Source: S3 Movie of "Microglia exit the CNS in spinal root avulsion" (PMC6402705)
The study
The authors use a laser to injure a 4 µm region of the spinal sensory root in living, anaesthetised zebrafish larvae, as a model of obstetrical brachial plexus injury, and film how phagocytic cells (microglia and macrophages) behave afterwards.

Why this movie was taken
It follows one microglia after a root injury in a Tg(pu1:gfp);Tg(sox10:mrfp) larva, from 4 days post fertilization. Green (pu1) labels both microglia and macrophages, so colour alone does not separate them; the authors identify them by their location before injury. Red (sox10) labels glial and neuronal cells of sensory and spinal nerves, including cells within the spinal cord. Single panel, spinning disk confocal, larva mounted on its side. Yellow box: injury site. White triangle: the tracked microglia. The two untracked green cells at the injury are macrophages. The spinal cord edge is not drawn. This is an excerpt of a 24-hour recording; the printed clock runs from 0 to 490 min, about 5 min per distinct frame if evenly spaced. Whether 0 min is the moment of injury is not stated. No scale bar is visible.

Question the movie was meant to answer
Where does the marked microglia go over time relative to the injury site and the red-labelled spinal cord, and what shape does it take?

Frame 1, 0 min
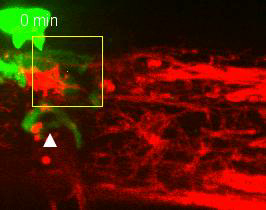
The dorsal root ganglion's sensory axons enter the spinal cord through a root that crosses a boundary between two phagocyte territories. Microglia normally stay inside the cord, surveying neurons and clearing debris, while macrophages patrol the periphery. In other injuries, damaged cells release signals such as ATP that draw phagocytes in. The experiment asks whether a microglia drawn to a root injury keeps to its own side of that boundary, and how its form changes as it moves.

Sox10 labels a mesh of cells and processes within the cord between dense longitudinal bundles; the dorsal one lies where the sensory-axon tract is known to run (PMC9207214). A compact, ragged-edged sox10-positive mass at the injury is probably root or nearby tissue. Ventral to it, a very faint rounded sox10 profile with a strand running further ventrally fits the ganglion and its nerve.

The tracked pu1-positive microglia is stretched into a thin, two-limbed arch over the dorsal surface of that profile. Such a shape suits a cell draped over the ganglion, so it may already be outside the cord, though overlap in depth could look the same. Round sox10-positive bodies touch one limb and may be debris. Two much brighter pu1-positive cells, the macrophages, crowd the injury's edge; one frame cannot show whether they were recruited.

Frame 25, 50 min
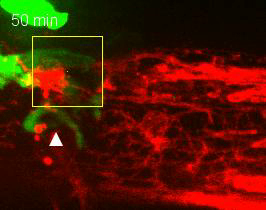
The two macrophages are remodelling quickly while the body of the tracked microglia holds its place. It keeps its arch and both limbs over the ganglion-like profile for all 50 minutes, so it is not rounding up and its body has not begun to move. Its reach may already be changing: a faint pu1-positive patch at the injury's ventral, cord-facing corner brightens and lengthens from about 45 min. This could be a process of the same cell or a separate phagocyte. The sox10-positive bodies stay against the same limb, which makes a chance overlap less likely, but they are not visibly drawn in or broken down, so engulfment remains unproven.

The dorsal macrophage pushes blunt lobes toward the injury over the first 25 minutes, then pulls back, as a cell probing with actin-driven protrusions would. The other macrophage stays pressed against the sox10-positive mass, and by 10 minutes their signals overlap at the contact and remain so. It is probably gripping or ingesting damaged tissue, though stacking in depth could look similar. The mass shifts its ragged edges without clearly shrinking, so any clearance so far is modest.

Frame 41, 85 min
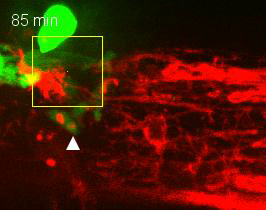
The microglia starts to relocate by sending a process ahead before its body moves. From 65 min a faint pu1-positive strand rises from the injury's ventral corner along its cord-facing side, and its dorsal part brightens until about 80 min, when it reaches the level of the cord's dorsal edge. At 70–75 min a faint bridge along the injury's ventral edge joins the corner to the arch, so the strand probably belongs to this cell. Behind it, the arch dismantles: the limb bearing the sox10-positive bodies retracts after 65 min, and by 85 min the old body is a short, oblique piece. Protrusion first and retraction behind fits actomyosin-driven migration, perhaps guided by damage signals.

One sox10-positive body travels with the cell, ringed by pu1 signal, while its small neighbours stay behind. Shared movement makes phagocytosis much likelier than the chance overlap considered earlier. A second, fainter inclusion appears near the old body's ventral tip.

The dorsal macrophage now commits rather than probes: it pushes a blunt protrusion into the injury's dorsal edge by 75 min, and its body follows by 85 min. The other macrophage's overlap with sox10 grows into a rounded patch from 75 min, suggesting a phagocytic cup or vacuole, yet most of the mass remains.

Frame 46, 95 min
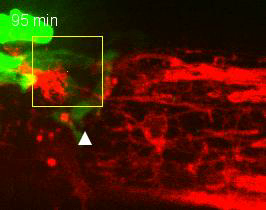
The microglia is transferring its mass from the old body to the process it laid along the injury. By 90–95 min pu1 signal thickens into a wedge at the injury's ventral edge, where that process begins, while the oblique old body beside it thins to a narrow ventral tail. The cell therefore looks branched: a strand along the injury's cord-facing side, a wedge at the corner and a tapering rear. The tail is probably what remains of the old arch limb rather than a fresh probe, and the strand holds steady while the wedge grows, as expected if cytoplasm is flowing toward it.

The large sox10-positive inclusion rounds up and shifts slightly with the cell, while free bodies nearby stay put, which supports uptake. The second inclusion is no longer distinct by 95 min; digestion or a change in depth could explain that.

The dorsal macrophage had not committed after all: its tip lingers in the injury at 90 min, then within five minutes the cell swings back and elongates along the dorsal margin. The other macrophage spreads against the sox10-positive strand, which shifts and looks broken by 95 min, perhaps from pulling, but the main mass persists.

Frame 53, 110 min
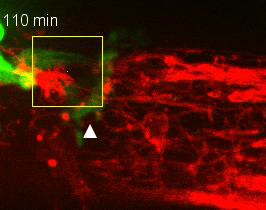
The microglia continues to empty its rear into the leading process along the injury. The strand on the injury's cord-facing side, already laid down by 85 min, thickens into a broad limb by 110 min, and by 105 min a faint extension of it reaches past the cord's dorsal sox10-labelled edge. Meanwhile the ventral tail thins, breaks up and shrinks to a short remnant. An established front that fills while the rear wastes away points to the start of whole-cell migration rather than local probing.

The large sox10-positive body stays put at this shrinking rear, and the pu1 signal around it falls by almost half between 95 and 110 min. It still stands clearly above the level around the free sox10-positive bodies nearby, so the body is better described as lagging in a thin part of the cell than as left outside it; release remains possible.

The dorsal macrophage retreats steadily from the injury, almost leaving view. The other macrophage tapers toward the sox10-positive mass and keeps its overlap there, as if tethered to tissue it is gripping or ingesting. The mass remodels its edges without obvious shrinkage, so bulk clearance is not evident.

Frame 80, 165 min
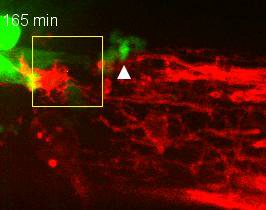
The microglia now moves as a whole cell, pouring itself along the limb it had laid beside the injury. The ventral tail is gone by about 120 min. From 135 min pu1 signal concentrates in the dorsal end, and by 150 min the injury's ventral corner is empty. A thin curved process sweeps from the limb toward the sox10-positive mass at 155 min and is gone five minutes later, probably a brief probe. Protrusion first and rear retraction last fits actomyosin-driven migration. The cell passes beside the injury rather than into the mass, and its branched, lobed front extends beyond the cord's dorsal sox10-labelled edge; no boundary marker shows which side of the cord's surface it occupies.

The lagging sox10-positive body catches up. It jumps into the cell's ventral end by 115 min, stays there until 135 min, then appears progressively further dorsally and sits in the limb from 150 min. The steps form one plausible path with the cell, so uptake is likely, although a similar body nearby at 140 min leaves some doubt.

The dorsal macrophage returns rounded up by 165 min. The other's overlap with sox10 swells at 135 min, then shrinks, while the mass persists, so bulk clearance is still not evident.

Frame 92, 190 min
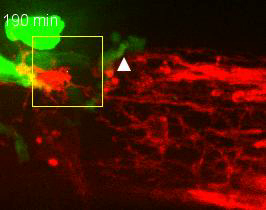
The microglia pauses at the cord's dorsal edge and redistributes itself instead of travelling on. Its lobed front stays put while the brightest pu1 signal shifts ventrally at 170 min and dorsally again by 175 min, then fades after 180 min as signal spreads into a slender limb beside the injury. The injury's ventral corner stays empty until 180 min; from 185 min a faint process runs from the limb back toward it, and by 190 min pu1 signal sits at the corner. The cell had therefore truly withdrawn its rear and is now reaching back along its old path, probably surveying from an anchored body. Its side of the cord boundary remains unproven.

The sox10-positive body carried earlier keeps its place in the limb until 180 min. At the limb's ventral end, an elongated sox10-positive structure gives way to several round bodies by 185–190 min, suggesting fragmentation into debris, and the carried body can no longer be told from them.

The dorsal macrophage withdraws until about 180 min, then surges back within ten minutes, spreading lobes over the injury's dorsal edge. The other keeps its overlap with the sox10 mass, which becomes smoother but persists. A faint pu1-positive cell of unknown identity lengthens ventral to the injury, beside the ganglion.

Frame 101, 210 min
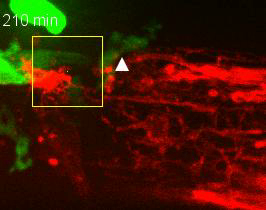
The microglia stays anchored at the cord's dorsal edge and explores in two directions, so the pause looks like active surveying rather than arrest. Its lobes barely move. The process it sent back along the injury becomes a continuous limb to the ventral corner by 200 min, with a bright patch at its end, then withdraws, and the corner is empty by 210 min. At the opposite pole, a faint, beaded process reaches dorsally from the lobes by 210 min, away from the injury and further beyond the sox10-labelled edge, probably driven by actin. The body has followed neither process. The sox10-positive bodies remain beside the limb, without visible uptake.

The dorsal macrophage reverses its surge, elongating and pulling away from the injury from 200 min. The other spreads along the sox10 mass at 195 min, then loses about half of its overlap by 210 min. The mass remains about as large, which argues for gripping or nibbling rather than bulk engulfment. The faint ventral pu1-positive cell branches at its tip.

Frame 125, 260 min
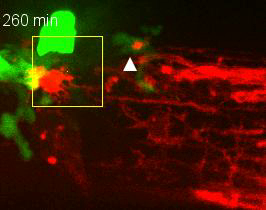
The microglia now appears to carry sox10-positive debris away from the injury, strong evidence of phagocytosis. Until 240 min its lobes and limb barely move, while one sox10-positive body sits among others at the limb's ventral end. The body shifts dorsally by 245 min, lies partway up the limb at 250 min and is within the dorsal lobes by 255 min, where it stays at 260 min as the limb fades. The accelerating, one-way path fits one engulfed body drawn inward as the limb retracts, though five-minute steps cannot prove identity.

As that side withdraws, a new pu1-positive process reaches ventrally back into the sox10-labelled tissue and touches another sox10-positive patch, faint at 245 min and clear by 250 min. The outward process seen at 210 min was therefore not followed by the cell body, and the microglia spans the cord's dorsal edge rather than travelling outward.

The dorsal macrophage withdraws until 225 min, then pushes into the injury by 260 min. The other's sox10 overlap rises and falls, with peaks near 220 and 260 min, yet the mass persists undiminished.

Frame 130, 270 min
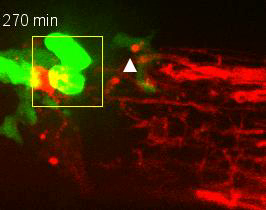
The dorsal macrophage makes its broadest contact yet with the damaged tissue, moving from probing to wrapping within ten minutes. It bends toward the sox10-positive mass and touches it with a narrow tip by 265 min, and by 270 min that tip has swollen into a large rounded lobe over the mass's cord-facing side. A thin probe that finds a target and then widens fits actin-driven phagocytic spreading. The patchy sox10 signal within the lobe could be ingested tissue or tissue above or below it, so the hidden ragged edge is not proof of clearance. The other macrophage keeps its grip opposite, leaving the mass between two phagocytes.

The microglia does not join them. It still spans the cord's dorsal edge, its sox10-positive body stays within the dorsal lobes, which supports uptake, and its ventral process persists. Its outward process shrinks to a faint tip, consistent with exploration rather than exit. The faint ventral pu1-positive cell switches direction: its long ventral process retracts while new extensions spread dorsally along the injury's ventral edge, between the ganglion and the mass.

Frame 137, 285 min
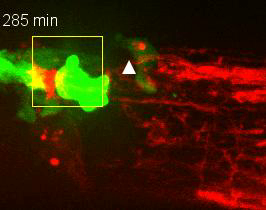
The dorsal macrophage pours its whole body into the lobe that gripped the damaged tissue, then drives on toward the cord. The dorsal part thins from 275 min and is a short stub by 280 min, while a new front bulges past the mass. By 285 min several blunt lobes have crossed the injury's cord-facing edge and meet the sox10-positive bodies there. Front lobes with a shrinking rear fit actin- and myosin-driven migration, perhaps toward fresh debris. The patchy sox10 overlap narrows to a curved rim against the mass, so the 270 min "attack" now looks more like adhesion or a foothold than bulk engulfment, though the bright pu1 signal could mask ingested material. The mass persists between both macrophages.

The microglia pulls its outer lobe back toward the cord while its ventral process holds. Its sox10-positive body stretches at 280 min and shifts with the surrounding pu1 signal, strengthening the case for uptake. The macrophage is nearing the microglia, but no contact is visible.

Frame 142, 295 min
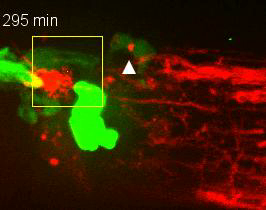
The dorsal macrophage turns ventrally instead of entering the cord, releasing most of its hold on the damaged tissue. By 290 min its dorsal lobe is gone and a ventral lobe protrudes. By 295 min most of the body lies ventral to the injury, with a short tip left beside the sox10-positive mass. This rapid switch of front fits actomyosin-driven migration. The mass's cord-facing side reappears, ragged and granular but without obvious loss, supporting a foothold rather than bulk engulfment; a sox10-positive body at the injury's cord-facing edge also remains. The other macrophage narrows to a smaller contact.

The microglia reverses the inward pull I described at 285 min. Its outer lobe swells outward again by 290 min, and the ventral process fades to traces by 295 min, probably retracting, though it could have left focus. Its sox10-positive body becomes rounder and moves outward between the lobes, as engulfed cargo would. The cell remains at the cord's dorsal edge, and the expected approach of the macrophage ends without visible contact.

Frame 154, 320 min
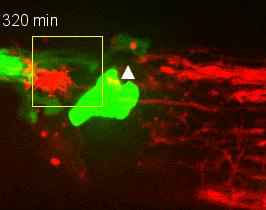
The dorsal macrophage swings back toward the cord, so its ventral turn at 295 min was only a brief detour. It contracts and releases the damaged tissue by 300 min, then by 305 min throws one lobe onto the sox10-positive mass and another toward the cord. The first withdraws within five minutes and the second grows, followed by the body and a shortening rear. Competing fronts that resolve into one fit actomyosin-driven steering. The mass persists, so this touch was probably sampling.

The new front covers the sox10-positive body at the injury's cord-facing edge from 310 min. Overlap persists there but barely moves, so uptake is possible but unproven. By 320 min the macrophage also overlaps the end of a thin sox10-positive process; without a boundary marker, cord entry cannot be judged. The other macrophage pulls back, loosening its grip.

The microglia shortens its inner lobe and regrows no ventral process, making retraction likelier. It keeps its sox10-positive body between the lobes and makes no visible contact with the approaching macrophage.

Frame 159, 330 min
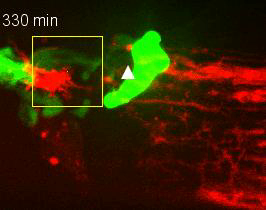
The dorsal macrophage turns its advance toward the microglia, and for the first time their pu1 signals meet. By 325 min it reshapes the cord-facing front into a narrow limb reaching the microglia's sox10-positive body. By 330 min most of the cell has poured into that limb, leaving a broad, lobed front across the cord's dorsal edge and a tapering tail beside the injury. Front extension followed by rear withdrawal fits actomyosin-driven migration. The contact could be real or an overlap in depth, and cord entry stays unproven.

Only the microglia's outer part remains visible; its inner lobe is either retracted or masked by the brighter macrophage. Its sox10-positive body barely moves and lies at the macrophage's margin at 330 min, so transfer is not shown. As the tail passes, the sox10-positive body at the injury's cord-facing edge reappears, making the uptake I considered at 320 min unlikely.

The other macrophage briefly gains sox10 overlap at 325 min, then thins, while the mass persists. Faint pu1 patches appear in the vacated area, either left behind or merely uncovered.

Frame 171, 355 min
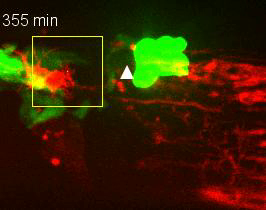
The dorsal macrophage stops travelling and spreads over the end of the cord's dorsal sox10-positive tract, probably exploring it by adhesion. Its tail retracts by 340 min while one lobe swings outward over the microglia's sox10-positive body. That lobe is gone by 345 min; the body reappears at the macrophage's margin, so this was a touch rather than uptake. A cordward front then holds and broadens, with patchy sox10 overlap growing by 355 min. This could be grip or ingestion, but the tract also lies in line with the cell, so depth overlap and cord entry stay open.

The microglia keeps its faint outer part, and from 345 min a thin pu1-positive arc runs from it toward the sox10-positive bodies beside the injury. Part of the microglia was therefore probably masked, or is re-extending, rather than displaced by the macrophage.

The other macrophage gains its broadest recent overlap with the sox10 mass at 355 min, as the mass's cord-facing side dims and becomes granular. This hints at clearance, but one time point cannot establish it.

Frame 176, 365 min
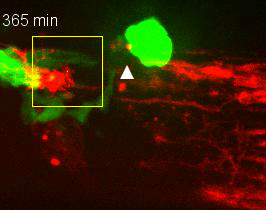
The dorsal macrophage lets go of the tract and moves outward, so its spread at 355 min was temporary exploration. By 360 min it has withdrawn its ventral lobe and pushed a new one dorsally, and by 365 min the body has followed, rounding up with only its ventral edge touching the tract. A switch of front followed by rear contraction fits actomyosin-driven migration. The sox10-positive tract end reappears where the cell had covered it, so the patchy overlap was probably adhesion or depth overlap rather than ingestion.

The microglia's outer part stays faint, and its sox10-positive body remains at the macrophage's margin without clear transfer. The thin pu1-positive arc now continues as a strand past the injury's cord-facing edge to the faint ventral pu1-positive cell. My assignment of that arc to the microglia is therefore uncertain; either cell could have extended it.

The other macrophage's overlap narrows, and the sox10-positive mass brightens again, which weakens the clearance suggested at 355 min.

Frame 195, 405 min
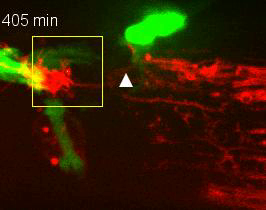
The dorsal macrophage sweeps across the microglia's sox10-positive cargo and moves off without it. From 365 to 395 min the body lies within the macrophage's pu1 outline, yet it scarcely shifts along the cord while the macrophage throws a long tail to the injury at 380 min and recoils by 390 min. At 400 min the body emerges at the macrophage's ventral margin, and by 405 min a round body lies at the tract's end as the macrophage moves outward in the opposite direction. A second, dimmer sox10-positive body also reappears beside the macrophage at 400 min. Overlap in depth explains this better than uptake by the macrophage, and the microglia probably lies beneath.

The pu1-positive arc separates from the faint ventral cell by 375 min and persists alone until about 395 min, which restores its likely identity as the microglia. By 405 min a thin strand instead runs ventrally beside the tract's end, so the microglia has probably shifted its processes cordward. The free sox10-positive body near the arc vanishes by 375 min, without visible uptake.

The ventral cell redirects its protrusion and stretches across the ganglion as a two-ended rod, perhaps surveying its surface. The other macrophage keeps its grip, and the sox10 mass persists.

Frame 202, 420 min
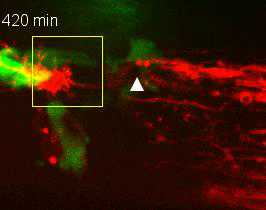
The dorsal macrophage moves off into the periphery and uncovers the microglia, whose body had probably persisted at the cord's dorsal edge. The macrophage blurs as it moves outward at 410 min and is only haze by 420 min, so it is leaving the field, the focal plane or both. Beneath it lies a dimmer pu1-positive body with a ventral process into the sox10-labelled tissue, its tip distinct from 415 min. By 420 min the body spreads cordward along the tract as a wedge, probably by actin-driven adhesion to it, and a second faint process begins to reach ventrally toward the injury's corner.

Two sox10-positive bodies sit at the microglia's ventral margin. The outer one, elongated at 405 min, rounds up and draws beside its neighbour by 420 min. This suggests that the microglia is gripping or pulling debris, though neither body is clearly enclosed. Their position supports the view that the macrophage merely lay over this material.

The ventral cell gathers into its ventral end over the ganglion. The other macrophage's overlap fluctuates without a clear trend, and the sox10 mass persists.

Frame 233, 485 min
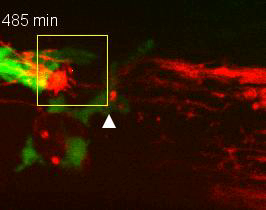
The microglia migrates back as a whole cell from the cord's dorsal edge to the ventral side of the injury, near where it began, apparently carrying sox10-positive debris. It again sends a process first: the cell elongates across the tract's end by 430 min and mostly holds that shape until 450 min, while a faint pu1-positive path already links its ventral end to the injury's ventral corner. The body then pours along this route within about 20 minutes, reaching the corner by 470 min and thinning into a branched arch by 485 min. Process first, body after fits actomyosin-driven migration. Sox10-positive bodies accompany it throughout, strengthening the case for uptake by the microglia. A faint strand along the injury's cord-facing side, visible from about 470 min, reaches dorsally by 485 min; it may be a trailing or new process. The cord boundary still can't be judged.

The ventral pu1-positive cell loses the limb that crossed the ganglion and remains at its ventral end, where a neighbouring pu1 patch grows into a branched cell or process. The dorsal macrophage's haze disappears; the other macrophage keeps its hold, yet the sox10 mass persists.

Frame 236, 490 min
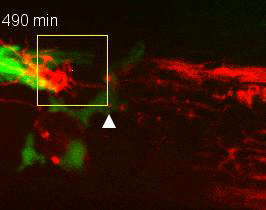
The microglia ends its return journey in a branched form, with its arch at the injury's ventral corner and a process already reaching dorsally again, probably surveying. The arch holds, while the faint dorsal strand noted at 485 min now joins it more continuously and thickens as its far tip draws back. That supports the strand being part of this cell, but a single step cannot separate retraction from a change in depth.

The large sox10-positive body that had crept dorsally beside the corner since 475 min is no longer there, and a dimmer one lies further dorsally along the strand. This continues the same direction of travel, so cargo is probably moving along the process, although these may be different bodies. The other body remains on the cordward side as the pu1 signal around it fades, so its uptake is less certain than I implied at 485 min.

The remaining macrophage narrows its overlap to the sox10 mass's ventral edge, and the mass persists. The microglia thus ends near where it began after a round trip to the cord's dorsal edge; which parts of the trip lay outside the cord remains unresolved here.

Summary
Phagocytes survey a damaged sensory root by extending, retracting and switching fronts, probably through actomyosin, guided in other injuries by signals such as ATP. The pu1-positive microglia starts as an arch over the ganglion-like sox10 profile just ventral to the injury. From 65 min it lays a thin process along the injury's cord-facing side, reaching the level of the cord's dorsal edge by about 80 min; the old body then empties, and from 110 to 165 min the whole cell follows. At the dorsal end of the sox10-labelled tissue it probes from a fixed base, apparently carrying a sox10-positive body outward at 245–255 min. The much brighter dorsal macrophage made repeated brief contacts with the sox10-positive mass, crossed toward the cord at 285–355 min, overlapped the microglia from about 325 min, and left view by 420 min. The uncovered microglia again extended a process first, then moved back to the injury's ventral side at 450–470 min, and was still branched at 490 min. The other macrophage stayed against the mass, whose area hardly changed, so bulk clearance was not evident within this excerpt.

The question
Partly answered. The microglia starts ventral to the injury, draped over what is probably the ganglion (0 min), travels to the dorsal end of the sox10-labelled tissue (165 min), is last clearly seen there at about 320 min before the macrophage masks it, is uncovered there at 410 min, and ends at the injury's ventral, cord-facing corner (490 min), near its start. Its shape alternates between arch, wedge, lobed body with processes, elongated body and branched arch. On both journeys a thin process precedes the body. It never clearly enters the sox10-positive mass. Masking from about 325 to 410 min makes identity least certain there. With no cord edge drawn, the movie cannot show when, or whether, it crossed the boundary; its place over the ganglion suggests that it may already be outside the cord at 0 min.

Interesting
1. The macrophage covers the microglia and its sox10-positive body (325–405 min), then leaves while the body stays with the microglia, so cargo exchange is not supported. The microglia also does not move off at once, although another recording of this study shows one reversing after meeting a macrophage. Overlap in depth without real contact could explain the difference. Confidence is moderate for the cargo and low for contact. Separate microglial and macrophage labels, a basement-membrane marker and z-stacks would test this.

2. Sox10-positive bodies move with the microglia on the way out (65–165 min), within it (245–255 min) and on its return. Mobile phagocytes could carry debris away from the injury. Uptake is likely, but continuous identity is uncertain. Photoconverting root debris and labelling phagosomes or lysosomes would test this.

3. The cord's sox10 mesh fades steadily to background and the visible end of its ventral tract recedes smoothly by about a quarter of the field, while the ganglion keeps about half of its signal above background. A slowly tilting or drifting image plane, with bleaching, explains this better than degeneration. Separately, a pu1-positive cell crosses the ganglion from 370 min, and pu1-positive signal remains at its ventral end at 490 min, which could reflect surveillance of injured neurons. Confidence is low. Volumetric imaging of injured and uninjured larvae, with an axon label, would separate these.

